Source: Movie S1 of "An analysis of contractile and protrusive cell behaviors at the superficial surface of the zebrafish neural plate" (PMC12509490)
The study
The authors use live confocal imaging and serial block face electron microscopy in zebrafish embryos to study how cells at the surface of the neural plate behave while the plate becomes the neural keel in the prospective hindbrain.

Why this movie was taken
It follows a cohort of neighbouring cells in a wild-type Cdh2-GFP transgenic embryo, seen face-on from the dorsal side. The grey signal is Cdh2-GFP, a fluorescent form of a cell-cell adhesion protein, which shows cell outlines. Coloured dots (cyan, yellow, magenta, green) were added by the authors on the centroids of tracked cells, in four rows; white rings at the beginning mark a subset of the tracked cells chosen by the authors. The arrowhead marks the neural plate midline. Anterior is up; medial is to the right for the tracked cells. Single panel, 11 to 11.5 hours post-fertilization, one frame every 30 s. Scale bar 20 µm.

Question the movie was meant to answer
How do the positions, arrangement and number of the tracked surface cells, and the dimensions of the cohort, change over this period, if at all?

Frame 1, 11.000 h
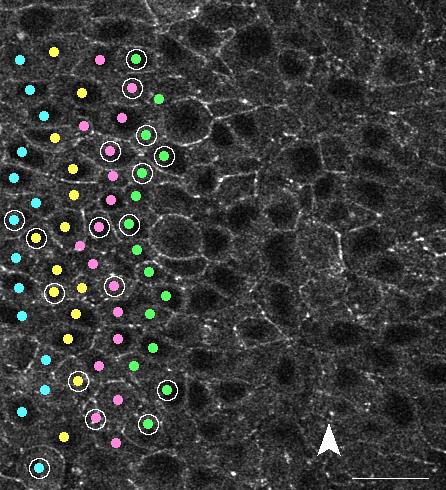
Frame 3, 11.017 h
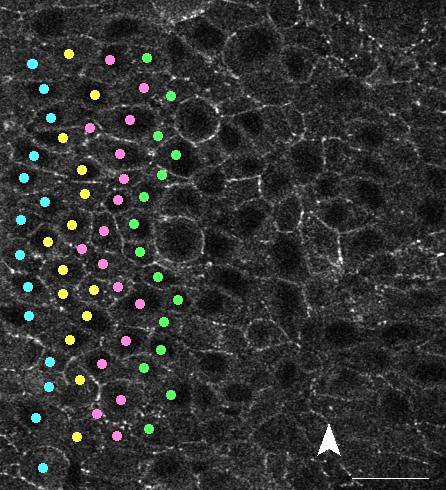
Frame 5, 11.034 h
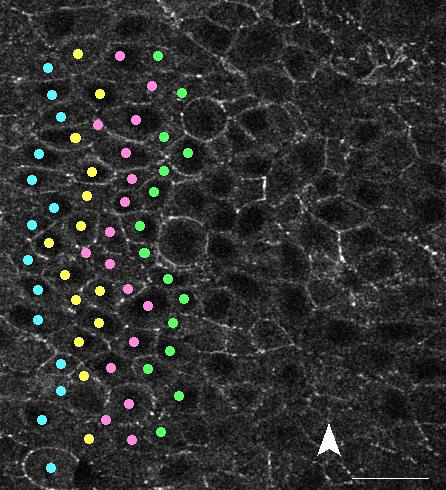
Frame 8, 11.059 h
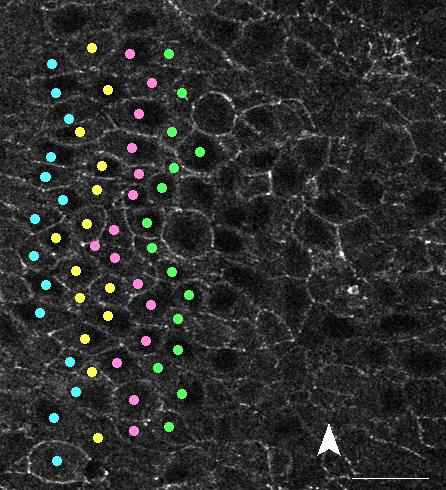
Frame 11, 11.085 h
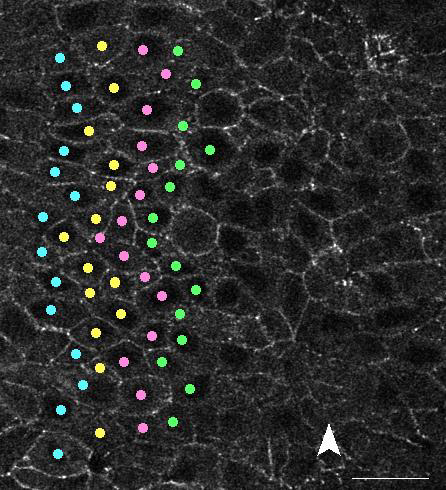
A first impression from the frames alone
The strip medial to the cohort loses most of its surface width while the cohort narrows modestly. Frames: the medial row starts about 47 µm from the midline marker and ends about 8 µm from it, so roughly four-fifths of the intervening width, several cell diameters, vanishes. The separation of the cohort's outer rows falls only from about 31 to 25 µm. Large profiles with dark nuclear areas beside the midline give way to a narrow seam of small, Cdh2-rich outlines. Inference: surface removal or constriction is far stronger in the untracked medial strip, so the 38% cohort loss probably understates what happens nearer the midline. The strip could also disappear from view by dipping below the optical plane as a groove.

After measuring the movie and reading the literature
Neural plate surface shrinks fastest beside the midline
In one zebrafish embryo, the strip of neural plate next to the midline almost disappears from view in half an hour while tissue further out narrows modestly, which fits the midline internalization that the authors and an earlier paper already describe.

What cannot be settled comes first. This movie has no depth data, so the true surface area and the exits of strip cells are unmeasured. The one direct test of stronger removal near the midline, tracked-dot losses per cell-minute, showed no significant gradient (3 of 22 losses inside 20 µm, p = 0.45), though few dots reach that zone.

The observation itself is correct, in one embryo. The teleost neural plate narrows and sinks at the midline to form a keel. Here the medial row starts 47.1 µm from the midline and ends 7.9 µm away, while the outer rows' separation falls from 31.2 to 24.6 µm. Seven of 15 medial dots linked throughout show the same, 46.7 to 9.9 µm. Optical flow gives convergence of 0.046 per minute within 25 µm of the midline and about 0.01 on the left flank. Both sides move inward, so this is not drift. Dark nuclear blobs visible in the strip fall from 25 to 7, and a seam of Cdh2-rich outlines appears. Within the cohort the narrowing is uneven rather than smoothly graded, and survivors alone narrow to 71%.

The cause is inferred. Constriction and internalization at the midline, with a dipping surface, explain it best. The source's micrographs show a concave midline at keel stage, and late frames cut nuclei laterally but outlines at the midline. The shares of constriction and geometry are unknown. A strip bounded by an internalizing midline must also lose a larger fraction of its width, so the contrast is partly built in. The 38% cohort loss counts 23 vanished dots, whereas the authors ring 17 of 60 as internalizing.

In other movies, medial convergence exceeds both flanks in the superficial Movie S2. In the 8 µm deep Movie S7 it clearly exceeds the right flank only; the left depends on the interval chosen.

The biology is published. The source says most cells internalize within 20 µm of the midline and that this zone fills with small profiles, citing this movie. It plots midline against para-midline internalization (Fig. 1H) and smaller surface areas medially (Fig. 2F). Araya 2019 showed from z-stacks that medial dorsal profiles halve in an hour while lateral ones stay constant, close to the test the first reader requested. Only a strip width from one embryo is left as new.

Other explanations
1. Groove or plane geometry: very likely contributes (75%), unlikely to be the whole cause (10%). For: Fig. 7B,E; late frames cut nuclei laterally and outlines at the midline. Against: z-stack shrinkage in PMC6372647. Not separable here; the nuclear count would fall under either cause.
2. Drift: rejected, the two sides move toward each other.
3. Geometry of a sink (caution): a strip whose inner edge is nearly fixed at an internalizing midline must lose a larger fraction of its width, so the contrast is partly built in.
4. Removal per cell no stronger medially: not excluded. Losses per 100 cell-min are 2.6 (<20 µm, 3 events), 1.8, 1.5, 1.5, 2.0 (20-60 µm), 0 (>60 µm); p = 0.45. The dots reach the midline zone only late, so power is low.
5. Strip cells leave along the AP axis: not tested cell by cell; one large round strip cell moves anteriorly as well as medially. The cohort does not elongate (paper).

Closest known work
PMC6372647 (Araya 2019, opened): nearest. Same tissue and stage; z-stacks show medial dorsal profiles halve in 60 min, lateral constant, cells lost from the plane; conveyor-belt replacement. Differs only in measuring cell area rather than strip width.
PMC12509490 (source, opened): same movie and process; lacks the strip-width number, which is all that is left as new.
PMC10659374 (opened): midline apical constriction and shallow groove, mainly more anterior.
PMC7846805 (opened): forebrain hingepoint; cites individual internalization in the hindbrain medial zone.
PMC4022452 (search result only, not opened): convergence before internalization.

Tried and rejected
Loss rate by distance: no significant gradient, p = 0.45. Three apparent losses were linking gaps and were removed. The large round strip cell was visible to about frame 39 with an unclear end, so not used. Dark-pixel fraction as a cell count: no usable trend; replaced by blob counting, which is unvalidated late. First profile of S7 used a wrong scale, replaced in a check. S11 shows no midline. S8 is myosin, viewed only.

